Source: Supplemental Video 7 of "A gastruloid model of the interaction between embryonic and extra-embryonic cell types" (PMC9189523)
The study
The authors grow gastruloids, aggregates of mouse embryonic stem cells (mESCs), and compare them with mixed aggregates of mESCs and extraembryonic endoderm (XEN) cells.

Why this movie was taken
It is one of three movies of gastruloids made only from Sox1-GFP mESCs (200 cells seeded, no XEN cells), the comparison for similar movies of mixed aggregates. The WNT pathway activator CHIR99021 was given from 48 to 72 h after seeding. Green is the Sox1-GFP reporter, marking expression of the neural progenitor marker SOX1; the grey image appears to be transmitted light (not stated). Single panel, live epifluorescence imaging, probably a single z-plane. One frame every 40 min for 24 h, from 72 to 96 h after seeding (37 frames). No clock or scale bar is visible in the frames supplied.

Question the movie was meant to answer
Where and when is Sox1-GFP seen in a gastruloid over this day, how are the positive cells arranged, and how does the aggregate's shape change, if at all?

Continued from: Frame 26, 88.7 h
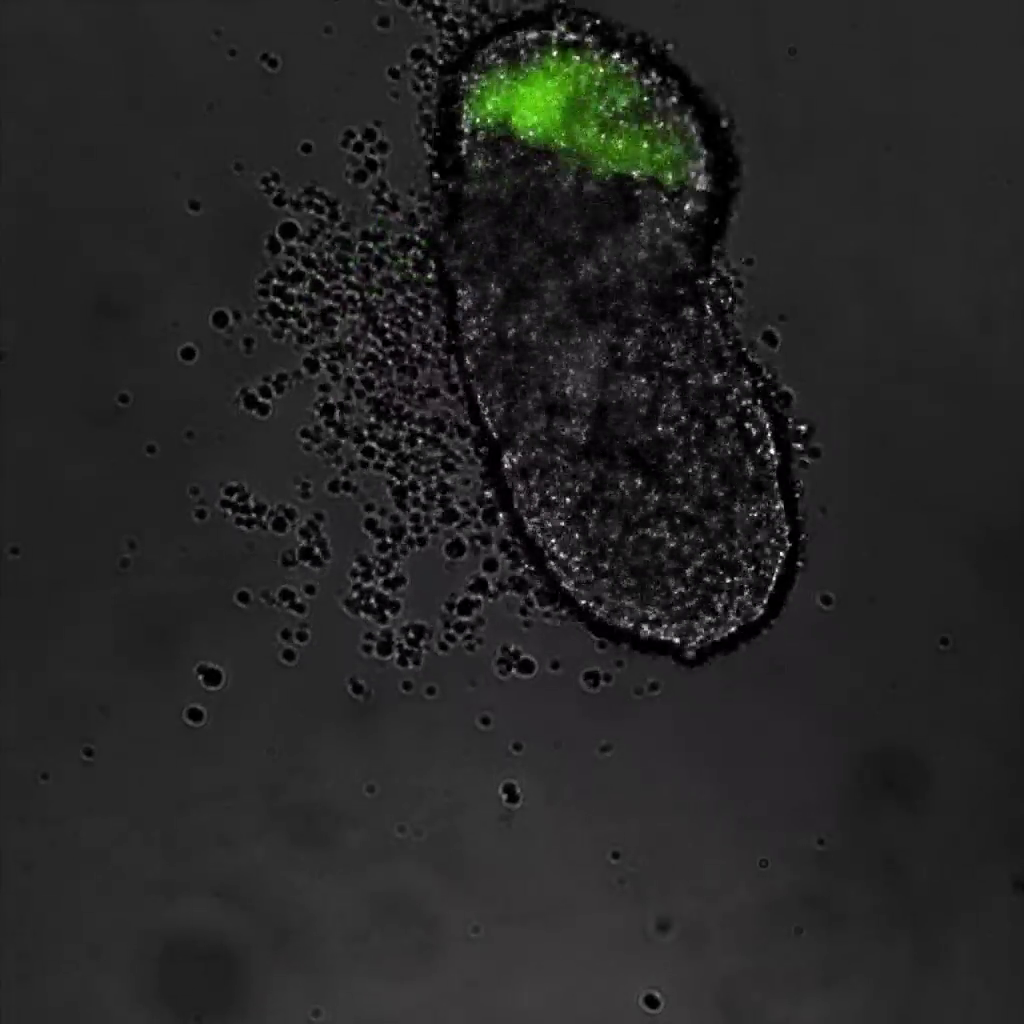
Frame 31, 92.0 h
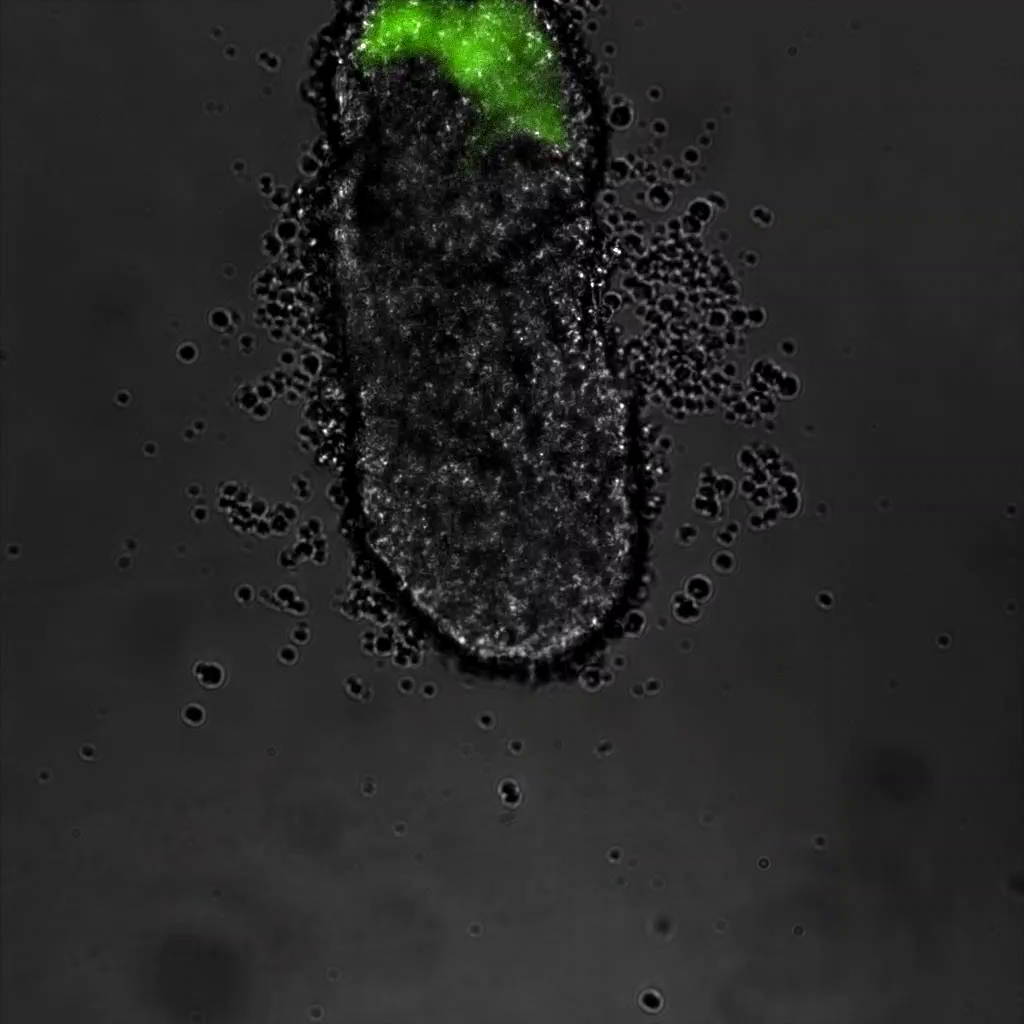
The gastruloid straightens and lengthens as it slides back over the littered flank. Both ends move first, then the GFP-negative pole swings across while the neural end pushes outward until its tip, and finally part of the Sox1-GFP domain, leaves the field. Total length can no longer be measured at the end, but just as the tip reaches the field edge, at about 90 h, the aggregate is already about 1.6 times its length at 72.0 h. The GFP-negative part alone then looks roughly 10% longer along its axis than at 88.7 h, with little change in width. This strengthens the case for axial elongation, perhaps by growth with cell rearrangement along the axis, although straightening and levelling of a tilted body could contribute.

The notch opens into a shallow dip and faint indentations come and go on the opposite flank, so the separate-lobe look at 88.7 h was at least partly bending.

The visible Sox1-GFP cells stay polar, with a concave border, an arm along the former notch flank and a dim tongue that varies between frames, so rolling or focus may shape it. No second centre forms. The dense bodies along the departing flank were mostly uncovered.

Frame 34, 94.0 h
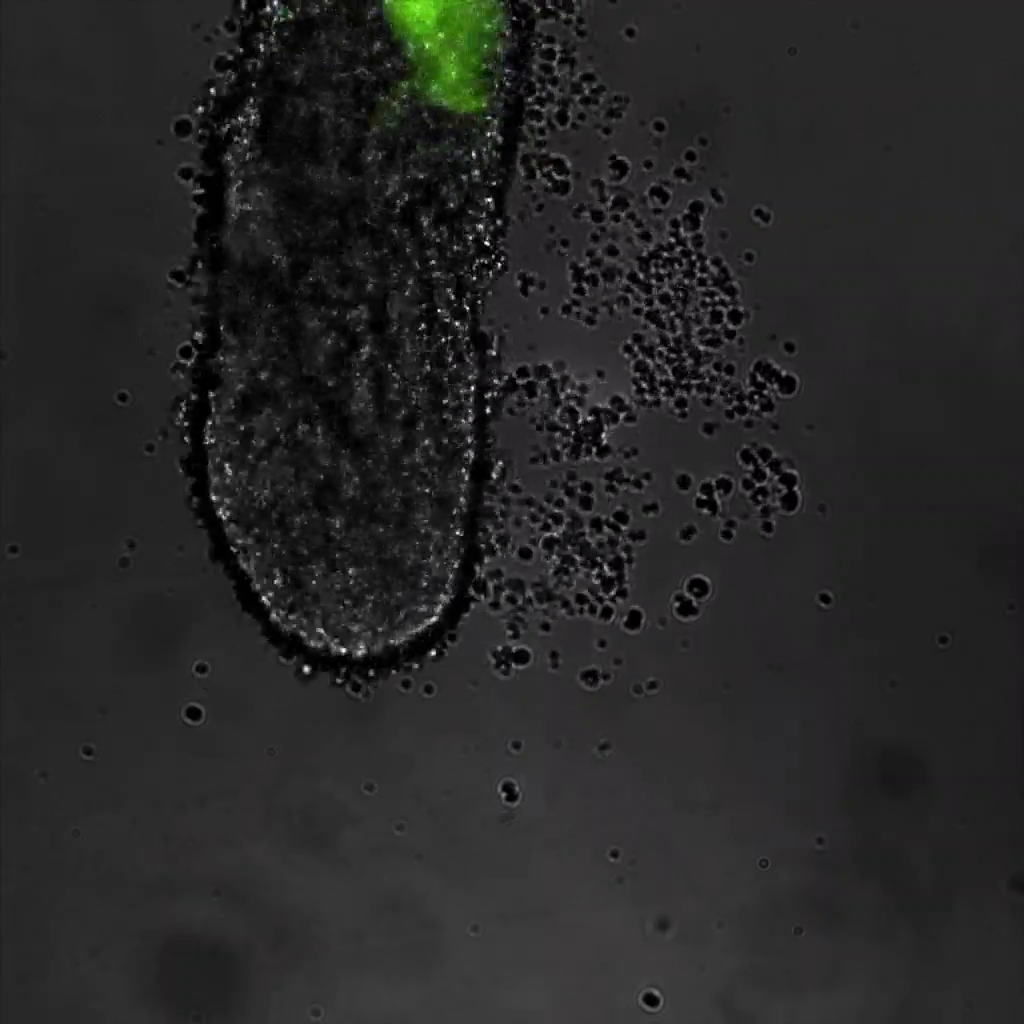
The gastruloid pivots in two steps. Its Sox1-GFP end swings away from the former notch flank first, bending the body and deepening the dip there. In the last 40 minutes the GFP-negative pole follows, and the body straightens. The dip comes and goes with the bend, so it is probably flexing rather than a fixed constriction.

From the pole to the end of the GFP arm, the visible GFP-negative part lengthens gradually by about 5 to 8%, and it ends slightly narrower. This fits continuing axial elongation, perhaps by cells rearranging along the axis. It is modest evidence, because the arm tip is an unreliable landmark and rolling could give the same view.

The visible Sox1-GFP cells now hug the former notch flank, while tissue on the other side is GFP-negative up to the field edge. Much of the domain has left view, so this does not show loss of expression. No second centre is visible.

The departing flank exposes clusters of shed bodies, while the advancing flank covers or sweeps up those ahead.

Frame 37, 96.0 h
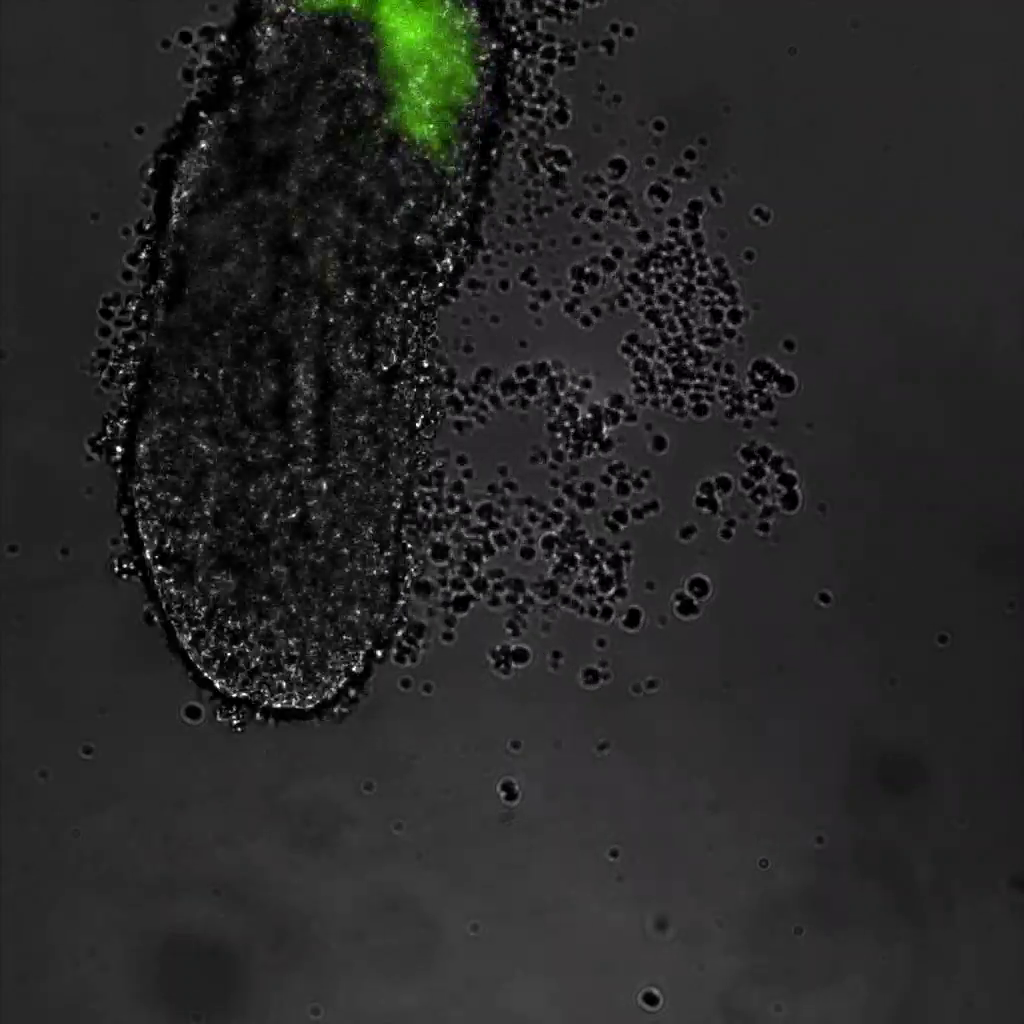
The gastruloid bends, then slides lengthwise. Its GFP-negative pole first swings away from the littered former notch flank, deepening the dip there into a notch, which then softens to a shoulder. In the last 40 minutes, the body shifts toward that pole. Its flexing repeatedly at this site suggests a compliant region of GFP-negative tissue. From pole to GFP arm tip, length varies by only a few percent, so the gradual lengthening noted at 94.0 h does not clearly continue.

The slide returns more of the Sox1-GFP domain to view: a band across the end joined to the flank arm, enclosing GFP-negative tissue. The signal-free side at 94.0 h was thus a matter of view, and the recurring arm makes some real interlocking plausible again. A barely visible fleck in the negative tissue is too faint to call a new centre.

Over the day, SOX1-reporting cells stayed polar and cohesive, while the aggregate elongated clearly: it was about 1.6 times its starting length by 90 h, at nearly constant width. Its loose, ragged flank fits continuing cell shedding.

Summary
A gastruloid divides an initially uniform stem-cell population into territories with different fates, and its growth can be channelled along one axis. In other work, WNT activation promotes primitive-streak-like fates, with Brachyury at one pole (PMC5702072), while some cells become neural. Here, Sox1-GFP cells already occupied one end at 72 h and stayed polar and cohesive through 96 h. Around them the aggregate elongated steadily: from about 1.4 to 1.5 times longer than wide at 72 h, it reached twice its width by about 83 h and about 2.2 times by 90 h. Length rose about 1.6-fold and projected area nearly doubled, while width changed little, so added tissue, not narrowing alone, fed the axis. Nearly all of the gain was GFP-negative tissue. Growth combined with cell rearrangement probably explains this; levelling of a tilted axis alone is unlikely. Meanwhile the visible Sox1-GFP signal fell to about half by 85 h and recovered only slightly before the domain began leaving view. The gastruloid also pivoted and slid repeatedly, often reversing, probably passively, so brief changes in border, notch and brightness often reflected rolling or bending. Round bodies accumulated throughout, consistent with cell shedding.

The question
The movie answers it partly. Sox1-GFP is visible from the first frame, so its onset came before 72 h. The positive cells form one coherent domain at one end (72.0, 77.3, 84.0 and 87.3 h), varying in view from patch to crescent to cap; no convincing second centre forms. The domain fell from about a fifth of the projected area at 72 h to about a tenth by 84 h. At 96.0 h a band and flank arm are visible, but the field edge cuts off the rest. The aggregate changes from a short, notched ovoid to an elongated body, clearest between 72 and 90 h. Final length, total GFP and three-dimensional arrangement cannot be measured. The companion gastruloids in Videos 6 and 8, taken to be the same condition, also start with one Sox1-GFP lobe at one end, so that polarity looks typical and a chance fusion of two aggregates unlikely. Their later course differs: in Video 6 an inner tongue grows from the domain and brightens from about 88 h, and in Video 8 a dim second GFP region appears inside the body while GFP-negative tissue sends out more than one protrusion.

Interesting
First, the GFP-negative region lengthens substantially while the Sox1-GFP domain does not expand. Growth may be concentrated in non-neural tissue; confidence is moderate. Against this, other gastruloids elongating between 91 and 96 h showed cell division throughout the body, with cell rearrangement resembling convergent extension (PMC10866519). Light-sheet tracking, EdU labelling and Brachyury staining could separate proliferation, rearrangement and fate.

Second, Sox1-GFP dims during elongation, most steeply between about 81 and 85 h. Lower Sox1 activity, GFP dilution, loss of neural cells, bleaching or thickening tissue could explain it. In Videos 6 and 8 the visible signal ends well above its starting level, so dimming is not a fixed feature of these cultures, and bleaching alone is an unlikely cause if imaging was the same. Confidence that expression itself fell is low. Full z-stacks, a constitutive nuclear label and SOX1 staining would help.

Third, a GFP-negative rim lies outside the Sox1-GFP cells at the tip, clearest at 84.0 and 87.3 h. It could be a non-neural layer, dying cells or an optical-section effect; confidence that it is a distinct layer is low. Confocal sections stained for SOX1, E-cadherin, SOX17 and cleaved caspase-3 would help.

Fourth, round bodies accumulate around the neural end and flanks, while the GFP-negative pole usually keeps a smooth, compact edge. Regional differences in survival or adhesion could explain this, but movement redistributes the bodies, so confidence is low to moderate. Live caspase and membrane-integrity dyes, lineage labels and an immobilised gastruloid could locate their source.

